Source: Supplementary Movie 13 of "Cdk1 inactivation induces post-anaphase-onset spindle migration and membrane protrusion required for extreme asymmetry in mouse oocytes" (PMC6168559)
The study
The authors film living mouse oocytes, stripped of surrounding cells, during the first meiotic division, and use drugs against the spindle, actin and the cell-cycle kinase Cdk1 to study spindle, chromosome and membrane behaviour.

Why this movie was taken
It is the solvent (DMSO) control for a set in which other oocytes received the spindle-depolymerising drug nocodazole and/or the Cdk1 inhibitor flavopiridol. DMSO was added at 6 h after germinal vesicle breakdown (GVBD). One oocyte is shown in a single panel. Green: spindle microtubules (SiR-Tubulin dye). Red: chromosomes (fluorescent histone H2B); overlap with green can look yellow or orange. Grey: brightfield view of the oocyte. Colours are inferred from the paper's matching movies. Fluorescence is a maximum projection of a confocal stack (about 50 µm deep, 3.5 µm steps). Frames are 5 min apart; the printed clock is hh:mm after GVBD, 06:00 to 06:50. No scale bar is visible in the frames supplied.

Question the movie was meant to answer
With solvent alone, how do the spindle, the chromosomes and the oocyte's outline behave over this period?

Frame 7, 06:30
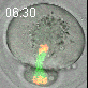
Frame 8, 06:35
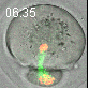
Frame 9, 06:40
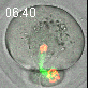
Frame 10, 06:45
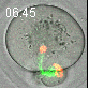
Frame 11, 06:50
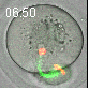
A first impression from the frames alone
Outer half-spindle and polar body swing about 90° around a fixed hinge after the base narrows. Seen: the SiR-Tubulin crossing point stays almost in place from 06:35 to 06:50. The outer H2B set and polar body travel sideways in one direction, and the array bends to nearly a right angle by 06:45. The motion continues one way from an array that first leaned the other way, then slows at 06:50. Inference: the polar body may roll on its tether through uneven cortical contraction. Alternatively, a still-lengthening central spindle may buckle because the polar-body tip cannot advance. The notes compare smaller swings in sibling movies, so this need not be an effect of DMSO. The fixed hinge and the buckling option make it more informative than simple drift.

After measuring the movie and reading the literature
Polar-body half-spindle folds sideways after the neck narrows
In one mouse egg, after the neck of the first polar body narrowed, the half of the spindle inside the polar body swung sideways through about a right angle while the half inside the egg hardly turned; three of five other filmed eggs showed smaller folds, and the cause is untested.

The cause of this motion could not be tested: no movie opened has a membrane or myosin label in 3D, zona removal or a cut midzone. What follows is a confirmed movement with an inferred explanation.

In this oocyte the spindle folds at the neck of the forming polar body. The bend along the tubulin signal is within noise at 06:30, then 34°, 58°, 87° and 100° at 06:50. The chromosomes in the polar body travel about 23 px, those in the oocyte about 3 px. The joint drifts only 3-4 px from 06:35. The oocyte turns 6-10° in the same direction, too little to matter, and turning cannot bend an array internally. The polar-body outline shifts the same way, but at first the chromosomes outrun it, so they also move within the polar body.

A fold near a right angle was seen in 1 of 6 oocytes. Smaller folds appear in 3 of the other 5: untreated Movie 7 (38°), DMSO Movie 8 (inter-chromosome line turns about 33°) and flavopiridol Movie 15 (about 49°). In those three the inner chromosomes move too, so the still inner arm is shown only here. Movie 3 has a narrow neck yet stays nearly straight. Movie 2, without SiR-tubulin, gave no clean hinge, so a contribution of the dye is not excluded.

The plainest reading is that once the furrow holds the midzone, the polar body turns on a flexible neck and lies against the oocyte. The paper's Fig. 3b, by eye the same oocyte, shows the polar body displaced hours later, so the displacement is not just projection. Movie 3 shows that a narrow neck alone is not enough. Buckling by a growing spindle is possible: the projected path grows from 31 to 40 px here, and in Movie 15 the chromosome sets keep separating. But in Movie 7 the path shortens as the bend develops, in Movie 8 the sets draw closer, and a changing tilt in depth could mimic growth. One-sided contraction is also possible: a cleft opens in the polar body here and in Movie 15.

The source paper does not describe or plot the fold in the text read, and a word search found nothing, but Fig. 3b and d show curved spindles. They also suggest that the movie clock is about 55 min early. The nearest other paper opened, on the second division (PMC3179692), describes a whole-spindle turn before the furrow closes. What is left as new is a measured fold after furrowing in one oocyte, of modest interest. The literature search covered titles and abstracts only.

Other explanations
1. Elongating spindle buckling against the polar-body tip (about 25%). For: main movie projected path 31.4 to 40.2 px while the straight distance falls 31.8 to 24.5 px, 06:30-06:50; in Movie 15 the straight distance grows 30.3 to 38.6 px during the turn, so elongation can continue, though a growing straight distance is not itself buckling. Against: Movie 7 path falls 38.4 to 32.0 px as the bend grows to 38°; Movie 8 straight distance falls 37.8 to 32.9 px. So path growth with folding is measured in 1 oocyte, and z-tilt could mimic it.
2. One-sided cortical or furrow contraction (about 20%). For: cleft and shrinking or defocusing lobe away from the swing, here and in Movie 15. Against: not evident in Movies 7 and 8; no actin or myosin label.
3. Whole-oocyte rotation or drift (<3%): only 6-10°.
4. Bend already present along the viewing axis (about 7% as sole cause): maximum projection cannot exclude a z component; outline shift and Fig. 3b 10:10 panel speak against it as sole cause.
5. DMSO: Movie 7 is untreated and folds. SiR-tubulin stabilisation: all 4 clear folds carry the dye and Movie 2 without it gave no clean hinge, so a dye contribution is not excluded.

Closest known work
PMC6168559 (source, opened): the curved spindle is visible in Fig. 3b and d, not described or measured in the text read. Left as new: the measured course of the fold, the near-fixed hinge and the 100° end value in one oocyte.
PMC3179692 (passages opened), nearest other paper: second polar body in mouse eggs; cap protrusion and a unilateral midzone furrow rotate the spindle from parallel to perpendicular before bilateral furrowing. Same: uneven cortical shape change turns a spindle. Differs: MII, whole spindle, before closure, opposite sense. Left as new: a turn of one half after furrowing in MI.
PMC10654508 (word search only, no match): mouse meiotic midbody.
Not opened, abstract openings only: PMC8448345 (MII spindle rotation), PMC10775986 (C. elegans meiotic spindle bending), PMC7341875 (post-anaphase spindle speed; may show bent late spindles).

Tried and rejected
Bend before 06:35: sign and hinge flip between frames, so automatic bend below about 25° is noise. Automatic hinge by maximum deviation was imprecise, so brightest neck tubulin and base row were used. Exchange of Movies 13 and 15 (suspected from the early clock): rejected, Fig. 3b matches Movie 13 and Fig. 3d matches Movie 15 by eye. Whole-oocyte rotation as cause: rejected. Movie 2 as a clean repeat: rejected, outer chromosome position jumps. A quiet inner arm as a general rule: rejected, inner chromosomes move in Movies 7, 8 and 15.

